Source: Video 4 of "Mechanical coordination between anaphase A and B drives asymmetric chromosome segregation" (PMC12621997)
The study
The authors track chromosomes and spindle poles in live early C. elegans embryos to ask how chromosome movement within the spindle and separation of the spindle poles each contribute to chromosome segregation in anaphase.

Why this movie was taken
It compares blastomeres in an intact embryo with blastomeres separated from each other after removal of the eggshell and vitelline envelope. Top: intact 2-cell embryo, AB left, P1 right. Bottom: dissociated AB (left) and dissociated P1 (right); a bottom panel can be black at some times. No gene is depleted. Magenta is mCherry::HIS-58 (histone H2B, chromosomes). Green is both GFP::TBG-1 (γ-tubulin, spindle poles) and GFP::AIR-2 (Aurora B, used as a marker of anaphase onset and of the central spindle). Spinning-disk confocal, maximum projections of 4 planes 2 µm apart (caption; the methods give 9 planes for this experiment), every 10 s; printed clock 0 to 330 s, its zero point not defined. Scale bar 10 µm.

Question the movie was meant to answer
How do chromosomes and spindle poles move during division in isolated blastomeres, compared with the same cells in an intact embryo?

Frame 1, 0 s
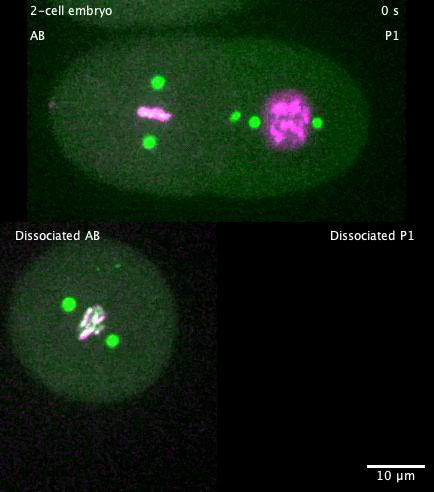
The two-cell C. elegans embryo divides asynchronously: the larger anterior cell, AB, normally enters mitosis about two minutes before the germline-lineage cell P1. In each, γ-tubulin-rich centrosomes organise a spindle that captures and aligns the chromosomes. At anaphase, sister chromatids can separate by moving toward the poles, by the poles moving apart, or by forces from the central spindle between them. Cortical dynein pulling on astral microtubules helps separate the poles, and it depends on cell shape, polarity and neighbour contact. Isolating the blastomeres tests how much segregation relies on that setting.

Intact AB is at metaphase: its chromosomes form a tight plate between poles about 10 µm apart, on an axis transverse to the embryo's long axis. P1 is still in prophase, with condensing chromosomes inside a nucleus that retains diffuse histone, so its envelope is probably still largely a barrier. Its centrosomes already flank the nucleus along the long axis. The extra spot near the AB–P1 boundary is probably AIR-2 on the midbody remnant of the first division.

Dissociated AB has rounded up and built a bipolar spindle of similar length, but its AIR-2-coated chromosomes remain loosely arranged, suggesting late prometaphase. Dissociated P1 is not yet shown.

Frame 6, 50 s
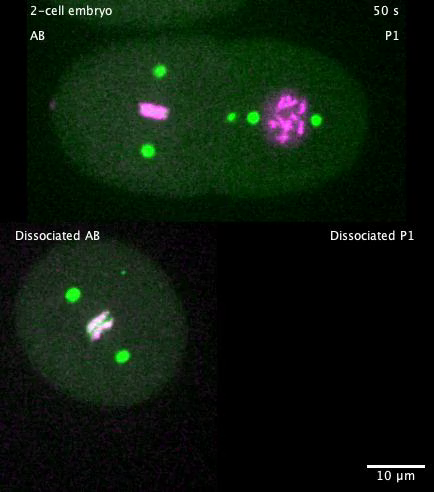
Both AB spindles lengthen while their chromosomes still form a single mass. In intact AB the poles move steadily from about 10 to 14 µm apart, a little faster near the end. The plate becomes visibly thicker along the spindle axis, which suggests that sister chromatids are just starting to part, though two sets are not yet resolved.

Dissociated AB completes congression: its loose chromosomes gather into a compact plate by about 40 s, and by 50 s they look like two close parallel bands, probably early anaphase. Its poles reach a similar separation, less smoothly, perhaps because the spindle tilts in depth as it turns. Elongation therefore does not require the eggshell or P1 contact. Astral pulling at AB's own cortex could drive it, but so could outward sliding within the spindle.

P1's poles stay about 11 µm apart as its chromosomes condense into distinct rods. Fading diffuse histone suggests the nuclear envelope is starting to leak, although a haze remains.

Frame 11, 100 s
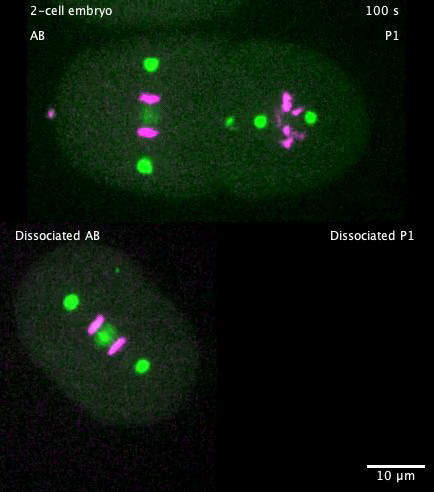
Both AB cells are in anaphase, and sisters part in two ways at once: the spindle lengthens and each set also moves a little closer to its pole. In intact AB, the resolved sets go from 2.7 to 5.9 µm apart between 60 and 100 s while the poles part from about 15 to 17.5 µm, slowing toward the end. Between 50 and 80–90 s each set comes roughly half a micrometre nearer its pole (about 6.3 to 5.8 µm), then stops, so spindle elongation matches about three-quarters of early segregation. Isolated AB shows the same split but runs slightly behind, at 5.1 µm between sets and 16.5 µm between poles, and the cell lengthens along its spindle.

AIR-2 leaves the chromatin for the central spindle in both cells, as expected when CDK1 activity falls. The movie cannot say which force moves the sets. In other intact embryos, cutting between pole and chromosomes sped up the poles but left chromatid separation unchanged, which favours the midzone (PMC13448692).

P1 loses most of its remaining nuclear histone haze between 50 and 80 s, marking envelope permeabilisation. Its poles then draw in from about 10.5 to 8.7 µm, probably as microtubules capture chromosomes, which gather toward the equator but remain unaligned: prometaphase.

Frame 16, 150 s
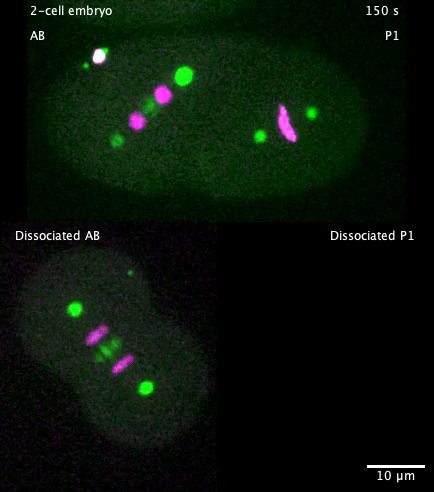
Both AB cells are in late anaphase, and elongation now accounts for all of segregation. Intact AB's poles reach 18.8 µm and its sets 7 µm apart by 130 s; isolated AB trails by about a micrometre (17.8 and 6.2 µm), reaching 18.3 and 6.7 µm at 150 s. Each set stays nearly 6 µm from its pole. Isolated AB's flanks pinch in from about 110–120 s, some 60 s after its sisters part, and the furrow deepens around AIR-2 patches, probably bundled microtubules. Cytokinesis thus starts without eggshell or neighbour.

Intact AB's spindle swings about 40°, and after 130 s it also tilts in depth, so its later shortening to 16 µm is probably foreshortening. The polar body and presumed midbody remnant travel round AB by a similar angle in the same sense, so the cell surface turns with the spindle. This matches AB's known skew of about 37°, attributed to chiral actomyosin flow (PMC7394549). P1's spindle turns about 20° the opposite way, probably dragged passively through the shared contact. The isolated AB spindle barely turns.

P1 completes congression: chromosomes gather from a ring-like array into a compact plate by 130–140 s, as its poles widen from about 8.3 to 9.7 µm. It is now at metaphase.

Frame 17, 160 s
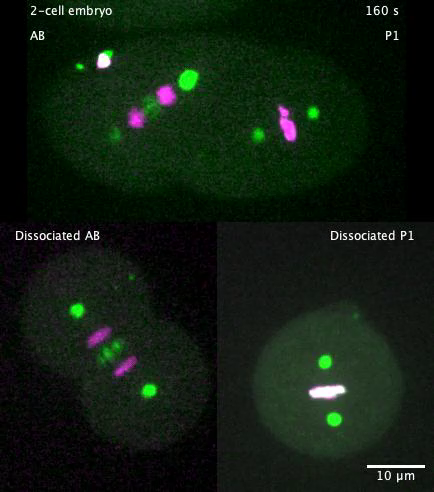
Isolated P1 enters the comparison with a bipolar metaphase spindle. A compact plate lies midway between poles about 10 µm apart, and AIR-2 overlaps the histone along it, as expected before anaphase. P1 can therefore hold an aligned spindle of near-normal length without eggshell or AB contact, even though its cell body is almost round. Its panel simply starts here, probably so that it matches intact P1 by mitotic stage, so its timing says nothing about a delay relative to AB. The small cortical spot with AIR-2 or γ-tubulin signal could be a midbody remnant.

Intact P1 also stays in metaphase, its poles about 10 µm apart. The plate looks uneven, perhaps because it tilts in depth, but no sister sets have separated.

In isolated AB, segregation continues slowly (about 18.6 µm between poles, 6.9 µm between sets) while the furrow deepens slightly. Intact AB's spindle keeps turning, by about another 7°, and one pole fades further, consistent with continued tilting.

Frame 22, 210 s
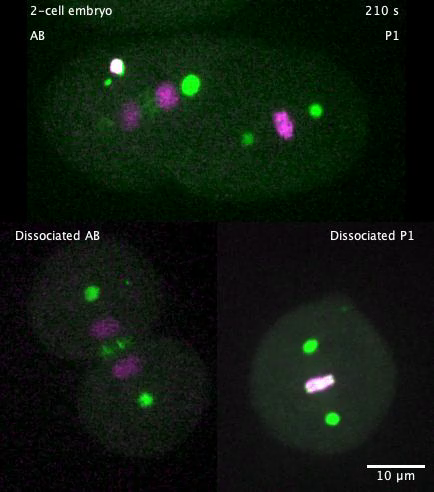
Both P1 cells pass from metaphase into early anaphase, repeating AB's sequence. Pole separation rises steadily from about 10 to 13 µm in isolated P1 and nearly as much in intact P1. Each plate stays compact until about 200 s, then thickens at 210 s into two barely resolved parallel bands. Spindle elongation therefore starts before sisters visibly part, and neither eggshell nor AB contact is needed for its near-normal pace. P1's own cortex could supply the pull, though outward pushing within the spindle is not excluded. AIR-2 remains on the isolated plate, as expected this early.

Isolated AB enters telophase: its chromatin swells and dims, probably decondensing as nuclei reform, while the furrow deepens around narrowing AIR-2 patches. Its poles still part, from 18.5 to 20.5 µm, but its chromatin masses only from 6.9 to 7.7 µm, so each centrosome pulls ahead of its chromatin by about 0.6 µm. Poles and chromatin can therefore move at different rates. Intact AB's chromatin swells similarly, but its tilted spindle makes distances unreliable.

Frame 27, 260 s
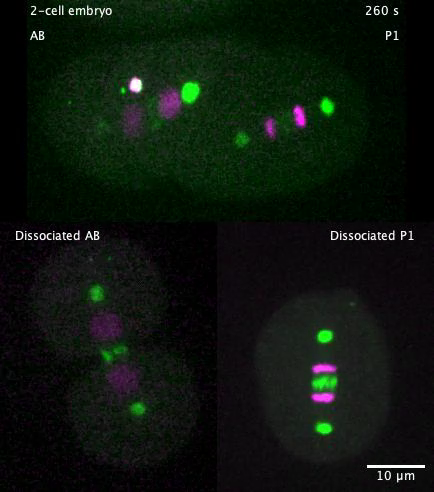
Both P1 cells carry out anaphase with almost the same geometry. In isolated P1 the poles part from about 13 to 16 µm while the sister sets go from barely resolved to 5 µm apart, and intact P1 ends at about 16 and 5.4 µm. Spindle elongation supplies roughly 70% of isolated P1's segregation. The rest comes from each set moving half a micrometre or more nearer its pole (about 6 to 5.4 µm), mostly by 240 s. The step is small, but it repeats AB's early anaphase in size and timing, so it is probably real chromosome-to-pole shortening.

AIR-2 leaves P1's chromatin for the central spindle, appearing between the sets by 220 s and concentrating into a midzone bar. The isolated spindle rocks by 10–15°, its poles broaden across the spindle axis, and the cell elongates along it. Together these hint at astral pulling by P1's own cortex, though midzone sliding could still contribute.

Isolated AB's poles barely advance (about 20.5 to 21 µm), yet its swelling, rounding chromatin masses part from 7.7 to over 9 µm, mostly after 240 s. The re-forming nuclei are therefore probably being drawn toward their centrosomes. Intact AB's chromatin also swells.

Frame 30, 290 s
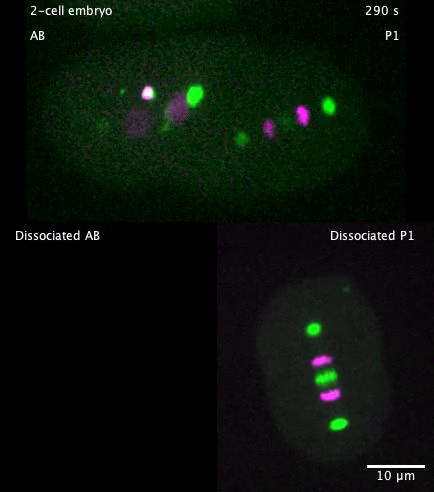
Both P1 cells continue through anaphase, and in the isolated one spindle elongation accounts for essentially all of the segregation. Its poles part from about 16 to 17 µm and its sister sets from 5 to 6 µm, while each set stays 5–6 µm from its pole. The half-micrometre approach toward the poles that I noted earlier does not continue. Intact P1's sets reach a similar 6.3 µm, but its poles appear to stall near 16 µm, perhaps because the spindle tilts in depth (one pole is dim).

Isolated P1's midzone AIR-2 bar becomes slightly narrower and more compact, probably as antiparallel microtubules bundle. The cell lengthens and its flanks flatten, perhaps just before furrowing. Its spindle swings about 15°, and a cortical spot moves the same way, so part of this swing is probably the whole cell turning.

Isolated AB's midzone patches draw together between the daughters by 280 s, consistent with furrow closure, with its poles steady near 21 µm. Its recording then ends.

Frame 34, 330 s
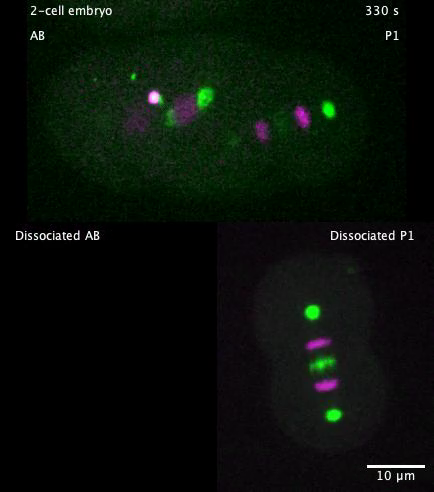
Both P1 cells reach late anaphase, and isolated P1 starts cytokinesis without eggshell or neighbour. Shallow furrows appear on both its flanks, level with the midzone, by 320–330 s, confirming that the earlier flattening preceded furrowing. This is about 100 s after its sisters parted, later than in isolated AB (about 60 s). Its AIR-2 bar breaks into patches, as in AB, probably bundled microtubules. Its poles part from about 17 to 18 µm and its sister sets from 6 to 7.3 µm, while each set stays 5–6 µm from its pole, so segregation still proceeds by elongation. The dimming, broadening chromatin may be starting to decondense.

Intact P1's sets reach a similar 7.4 µm and its poles about 17 µm, so the apparent stall near 16 µm did not last. The fading anterior pole makes that length a minimum.

Intact AB's nuclei dim further. The midzone AIR-2 between them gathers into a compact, brighter body, probably a forming midbody, as in isolated AB. AB's clear pole shrinks and becomes uneven, probably as pericentriolar material disassembles at mitotic exit. Overall, isolation leaves segregation largely intact, but cortical pulling and midzone sliding remain unseparated.

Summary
One-cell-pair recordings show each *C. elegans* blastomere aligning its chromosomes between γ-tubulin-rich poles and then segregating sisters mainly by lengthening the spindle, with a small, early chromosome-to-pole movement. Intact AB starts at metaphase (0 s). Isolated AB finishes congression by about 40 s. In both, the spindle lengthens before sisters part at 50–60 s, and poles are 16.5–17.6 µm apart at 100 s. AIR-2 leaves the chromatin for the midzone, as expected after CDK1 activity falls. Isolated AB begins furrowing at 110–120 s, and its chromatin swells into re-forming nuclei by 260 s.

P1 follows later. Intact P1 loses most of its remaining nuclear histone haze at 50–80 s, aligns by 130–140 s and separates its sisters from about 210 s. Isolated P1, shown from metaphase at 160 s, does the same and shows furrows by 320–330 s. Cortical pulling and midzone sliding could both drive elongation, and the movie does not separate them.

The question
The movie answers partly. Isolated blastomeres keep the normal pattern: poles part first, and sister sets then separate as each moves about half a micrometre nearer its pole. In early anaphase, spindle elongation matches roughly 70–75% of sister separation; later it matches all of it until telophase. This holds for AB and P1, intact and isolated, although tilt makes intact P1 less certain. For AB, isolation leaves a small lag: at 130 s, sets are 7.0 µm apart when intact and 6.2 µm when isolated, with poles at 18.8 and 17.8 µm. For P1, 260 s gives 5–5.4 µm between sets, and 330 s about 7.4 µm in both, with poles 17–18 µm apart. Eggshell and neighbour contact are therefore not required for near-normal segregation.

Small differences remain unresolved, because each condition is one cell, the intact spindles tilt in depth, and the clock zero is undefined. Intact AB cannot be measured reliably after about 130 s.

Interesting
1. Chromosome-to-pole shortening is brief and much the same size everywhere. Half-spindles lengthen before sisters part, to about 6 µm, then each set moves roughly half a micrometre back toward its pole within 20–40 s. In isolated AB, centrosomes later pull ahead of chromatin again (5.8 to 6.4 µm by 210 s). Poles and chromosomes may thus answer to partly separate forces, as laser cutting in other intact embryos suggests (PMC13448692). Confidence is moderate. Kinetochore and centriole tracking in 3D, with midzone cutting in isolated cells, would test it.

2. P1 may furrow later after sister separation than AB. Isolated AB's flanks pinch in about 60 s after its sisters part; isolated P1 takes about 100 s. P1's weaker cortical tension (PMC3254656 reports higher tension in AB) could contribute. Confidence is low, with one cell each. Cortical myosin imaging in many isolated pairs would test it. The two lobes of isolated P1 are still too similar at 330 s to show whether it divides unequally.

3. Intact AB turns as a whole, and P1 turns against it. AB's spindle swings about 40° at 100–150 s with the polar body and midbody remnant, while P1's spindle tilts about 20° the opposite way. AB's skew is known and depends on chiral cortical flow (PMC7394549); P1's turn is probably passive. Isolated AB barely turns then, but its spindle and furrow rotate by about 20–30° between 160 and 280 s, which could be free-cell drift. Confidence is moderate for AB, low for P1. Cortical myosin imaging and partial RhoA-pathway depletion would help.

